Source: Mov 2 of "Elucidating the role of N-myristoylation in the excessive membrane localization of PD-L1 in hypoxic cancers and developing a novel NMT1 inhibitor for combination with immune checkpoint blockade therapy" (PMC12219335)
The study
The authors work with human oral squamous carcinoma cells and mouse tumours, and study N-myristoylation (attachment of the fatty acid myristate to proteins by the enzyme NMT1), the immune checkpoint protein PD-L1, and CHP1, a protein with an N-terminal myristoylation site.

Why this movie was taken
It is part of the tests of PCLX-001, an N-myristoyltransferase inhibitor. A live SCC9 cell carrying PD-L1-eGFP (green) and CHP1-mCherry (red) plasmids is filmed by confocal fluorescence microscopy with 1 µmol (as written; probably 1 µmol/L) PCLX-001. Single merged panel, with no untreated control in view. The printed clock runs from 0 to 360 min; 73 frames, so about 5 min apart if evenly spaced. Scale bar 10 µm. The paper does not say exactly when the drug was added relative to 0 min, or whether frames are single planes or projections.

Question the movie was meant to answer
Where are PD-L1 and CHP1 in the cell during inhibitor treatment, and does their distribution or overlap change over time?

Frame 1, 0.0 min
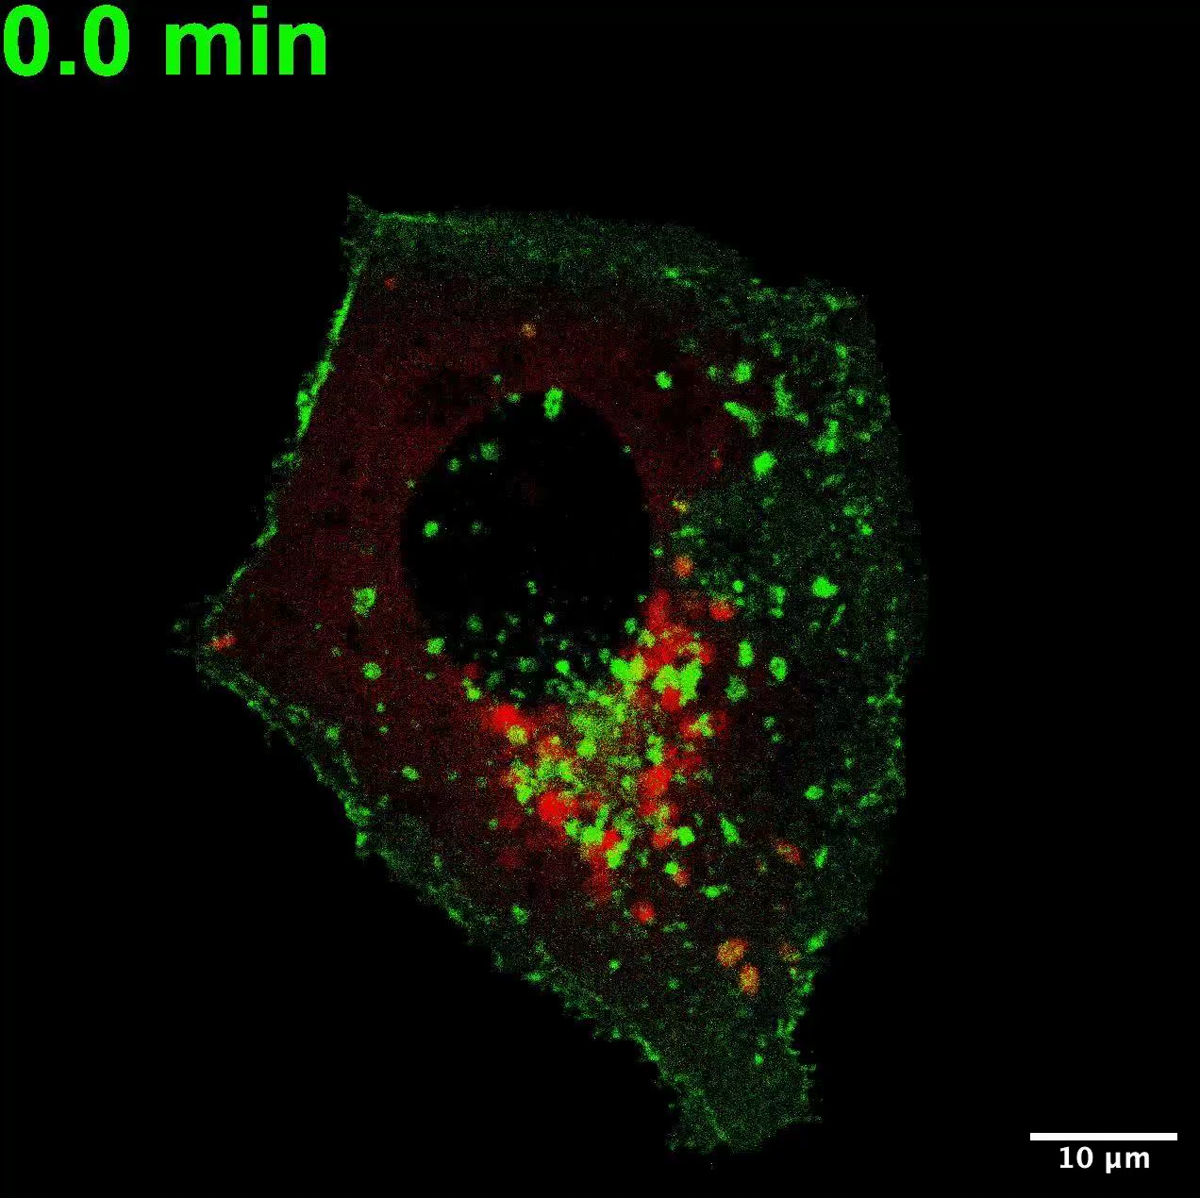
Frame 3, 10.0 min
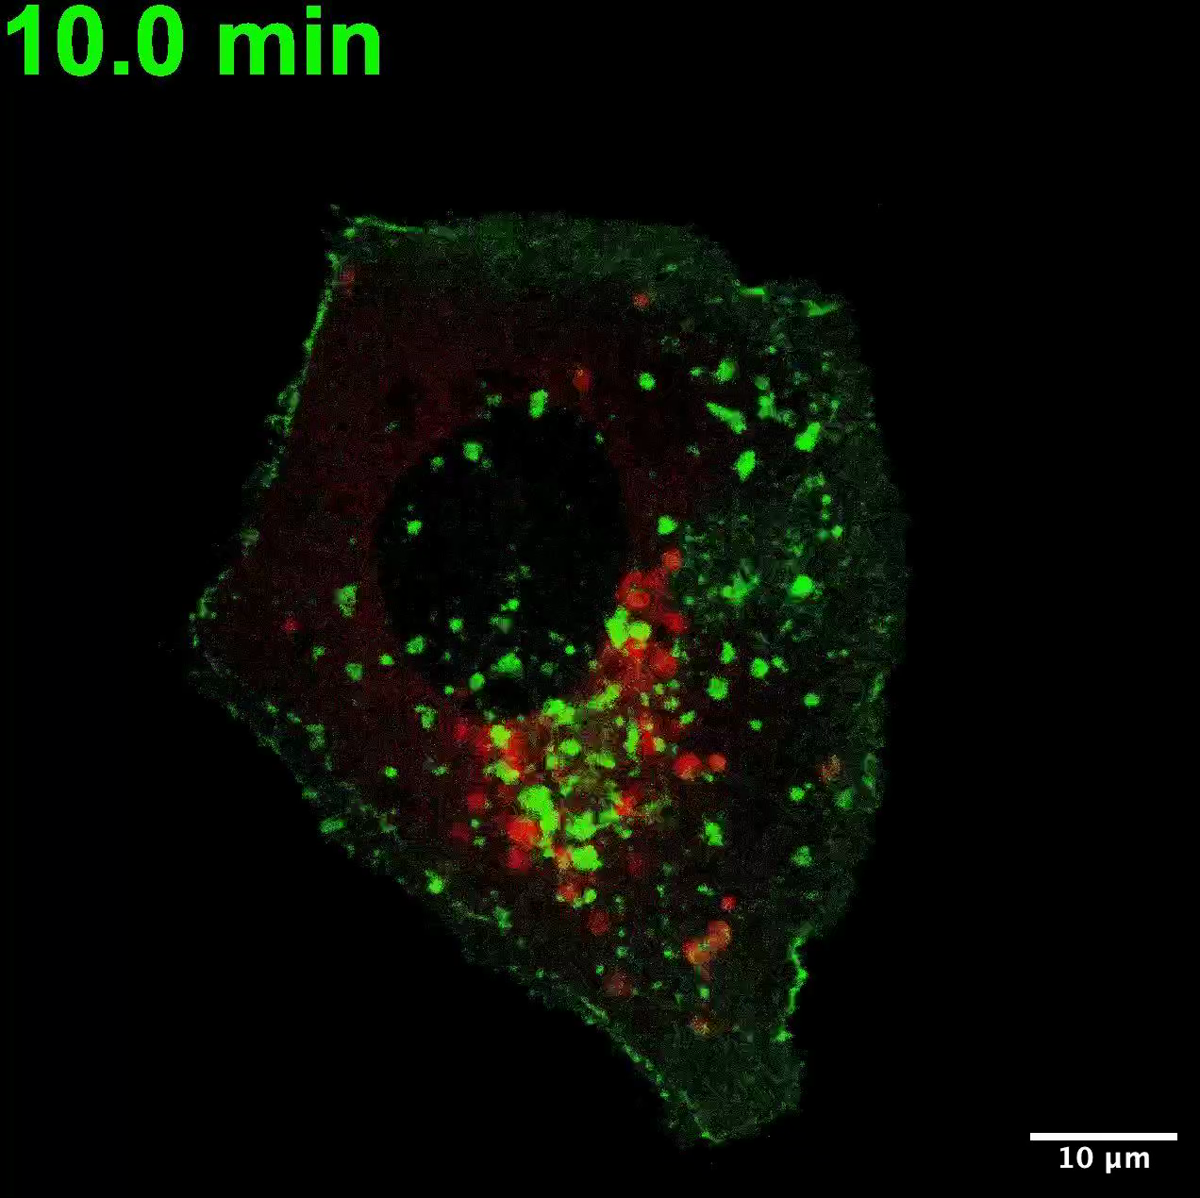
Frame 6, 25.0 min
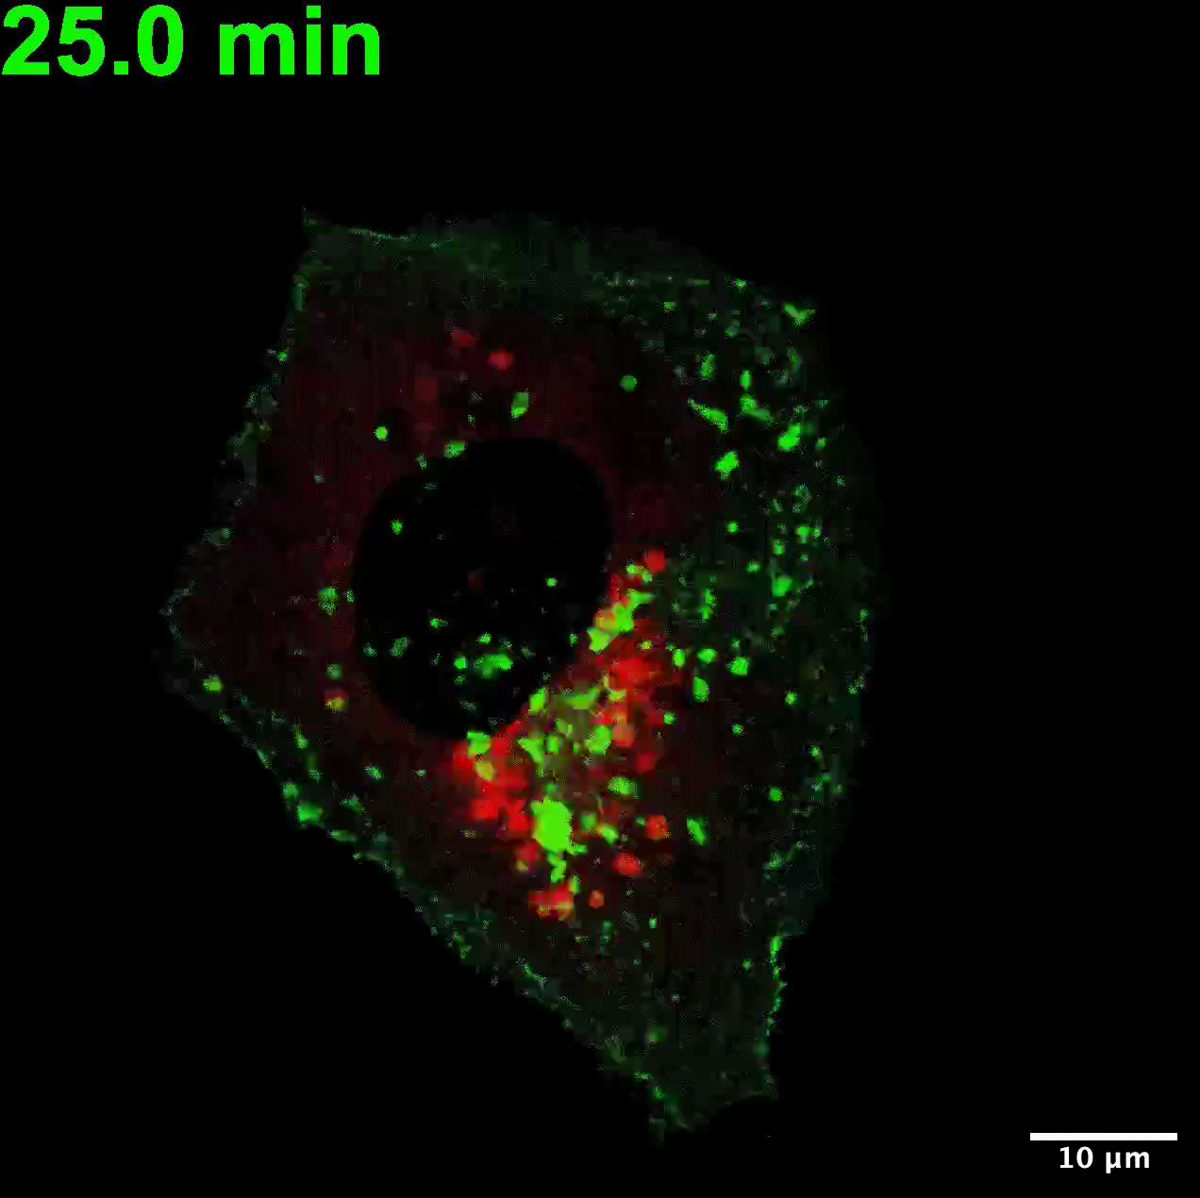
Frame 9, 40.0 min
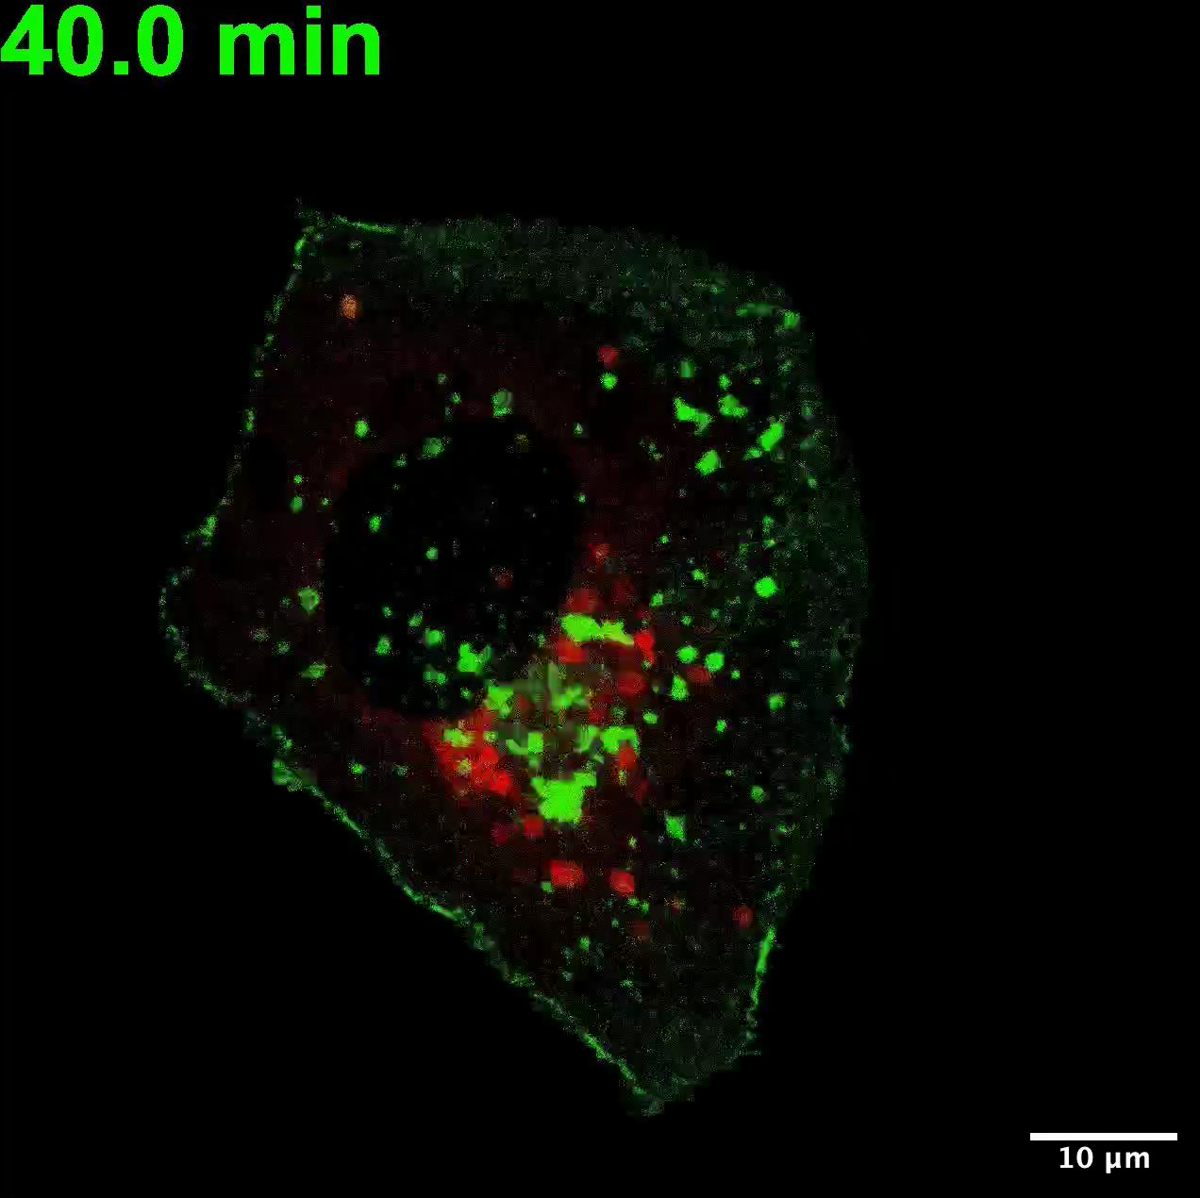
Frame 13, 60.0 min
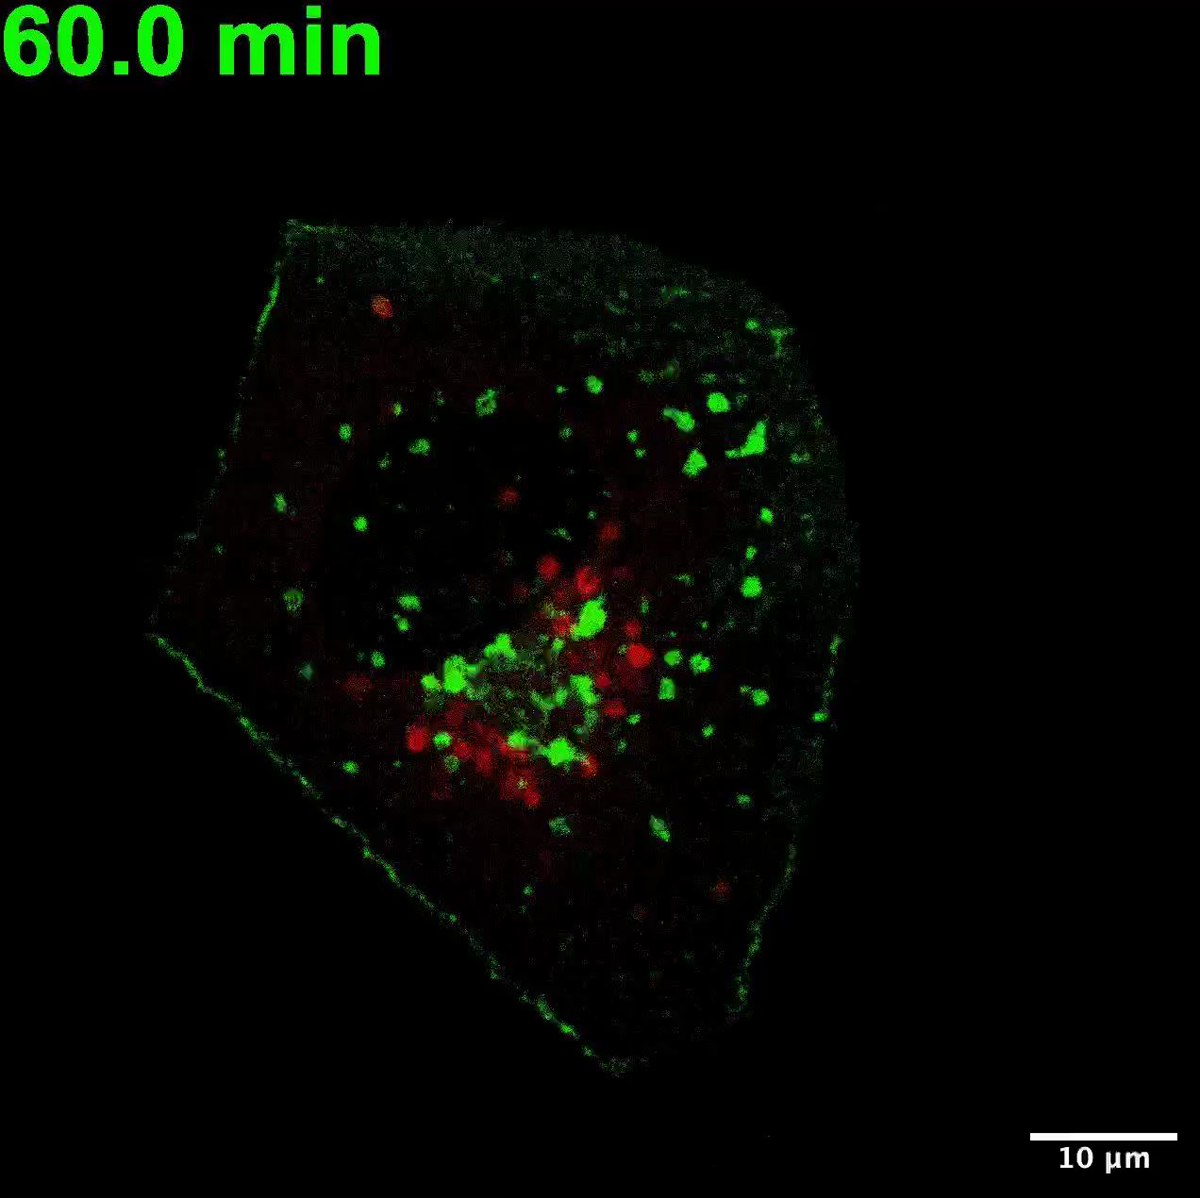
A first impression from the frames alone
CHP1 bodies lose their peripheral population and end confined beside the nucleus. Seen: isolated CHP1 bodies lie near the margins, the far corner and the narrow end on many frames up to about 155 min. They then return to the cluster. One short outward excursion follows at about 245 to 255 min, and by 305 to 360 min nearly all conspicuous bodies are packed in two juxtanuclear groups. Established: outward lysosome transport uses BORC, Arl8 and kinesin, and the BORC subunit myrlysin (BORCS5) is itself N-myristoylated and needs this to act on lysosomes. Inference: if the bodies are lysosomes, an N-myristoyltransferase inhibitor could progressively bias them inward without acting through CHP1 or PD-L1. The hours-long course fits loss of newly made myristoylated protein. Cell shape change, ordinary fluctuation or a dimmer peripheral signal could do the same.

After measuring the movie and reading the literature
A few outlying CHP1 bodies rejoin the cluster
In the only cell filmed, treated with an inhibitor of protein myristoylation, the one to four red CHP1-labelled bodies lying far from the main cluster disappear from the outskirts after about two and a half hours while green PD-L1 bodies stay spread out, but with one cell and no untreated control the drug cannot be blamed.

No untreated cell, second cell, lysosome marker or focus series exists, so the drug explanation could not be tested. What follows concerns one cell and one to four bodies per frame.

CHP1-mCherry marks round red bodies crowded beside the nucleus around a PD-L1-positive centre. A few lie farther out. Bodies more than 9.5 um from any large red group are present on 29 of 29 frames up to 140 min, on none of 19 at 145-235 min, on 5 of 13 at 240-300 min (one small body each) and on none of 12 at 305-360 min; green PD-L1 bodies measured in the same way stay at about 8-12 per frame. Other thresholds and sizes give nearly the same result. A real far body pasted into the empty frames at half brightness is found in 25 of 31, though at about a third brightness in only 3 of 31. Moderate fading is therefore an unlikely cause; strong fading is not excluded.

The claim of lasting confinement needs narrowing. One body below the nucleus is seen approaching and joining the cluster; another reaches the nuclear edge at 140 min and is absent in the next frame, perhaps out of focus. The red bodies as a whole do not contract: their mean spread dips from 7.7 to 6.8 um, then rises to 8.8 um as the cluster parts into two lobes. Bodies detached by at least 4 um return from about 200 min, and small red fragments appear near the narrow end at the finish.

Lost BORCS5 myristoylation is a reasonable idea, since BORCS5 knockout strips the periphery of LAMP1 lysosomes. But the reported effect of NMT1 loss on LAMP1 vesicles is the reverse, and these bodies are only presumed to be lysosomes, on the ground that mCherry can persist there. The paper's own mutant suggests another route: CHP1 that cannot be myristoylated is clumped beside the nucleus. Chance traffic of a few organelles remains the leading account.

The paper prints stills of this cell and, in the passages read, discusses only PD-L1/CHP1 colocalization. The second movie file is the same recording. Searches found no report of this exact effect. It is a real but small event of a known kind; many treated and vehicle cells with LAMP1 and Arl8b would be needed before reading more into it.

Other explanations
1. Drug lowers myristoylated BORCS5 and so outward lysosome transport (about 8%). For: BORCS5 knockout removes 90% of peripheral LAMP1 puncta; green bodies are unaffected; timing is compatible. Against: bodies not shown to be lysosomes; BORCS5, Arl8 and myristoylation not measured in this cell; much of the fall is early; partial return at 200-300 min; and in NMT1-deficient cancer cells LAMP1 vesicles were reported more peripheral, the opposite. 
2. Loss of CHP1's own myristate (about 10%). For: non-myristoylatable CHP1-mCherry is clumped beside the nucleus in the paper's 293T still. Against: one cell shown, other cell type; here existing bodies move and red-body area falls early then stays steady rather than growing. 
3. Focal plane or cell-shape change (about 15%). For: the narrow end rounds late, no z information, one body vanishes between two frames. Against: green bodies remain far out throughout. 
4. Dimming below detection (about 7%). For: bodies at 35% brightness would be missed in 28 of 31 frames; cytosolic red falls early. Against: bodies at 50% are found in 25 of 31; total red-body area is 81, 80 and 92-94 um2 before, during and after the gap.

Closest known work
Nearest opened: PMC12083638 (passages): BORCS5 loss clusters LAMP1 lysosomes near the nucleus. Same direction; differs in gene loss, HeLa cells and patient cells, a real lysosome marker, and no NMT inhibitor. PMC7371688 (passages): NMT1 or LAMTOR1 loss in cancer cells, LAMP1 vesicles more peripheral; same enzyme, opposite direction. PMC3931630 (passages): mCherry released in lysosomes; supports only the inferred identity. Abstracts only: PMC3240744 (Arl8/SKIP disperse lysosomes), PMC7582192 (PCLX-001 in lymphoma). Left as new: in one PCLX-001-treated cell, far CHP1-mCherry bodies disappear while PD-L1 bodies do not. Searches found no report of that.

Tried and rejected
Whole-area spread: shows a dip then a rise, against lasting inward movement. Isolation from one largest component: rejected because the core switched between lobes; replaced by distance from all large groups. MOESM10 as replicate: same recording. Strong dimming (below about 35%): cannot be excluded by the pasted-body test; moderate dimming is disfavoured. General retreat of all vesicles: rejected by green bodies. Two scripts returned no output and were rerun in lighter form.

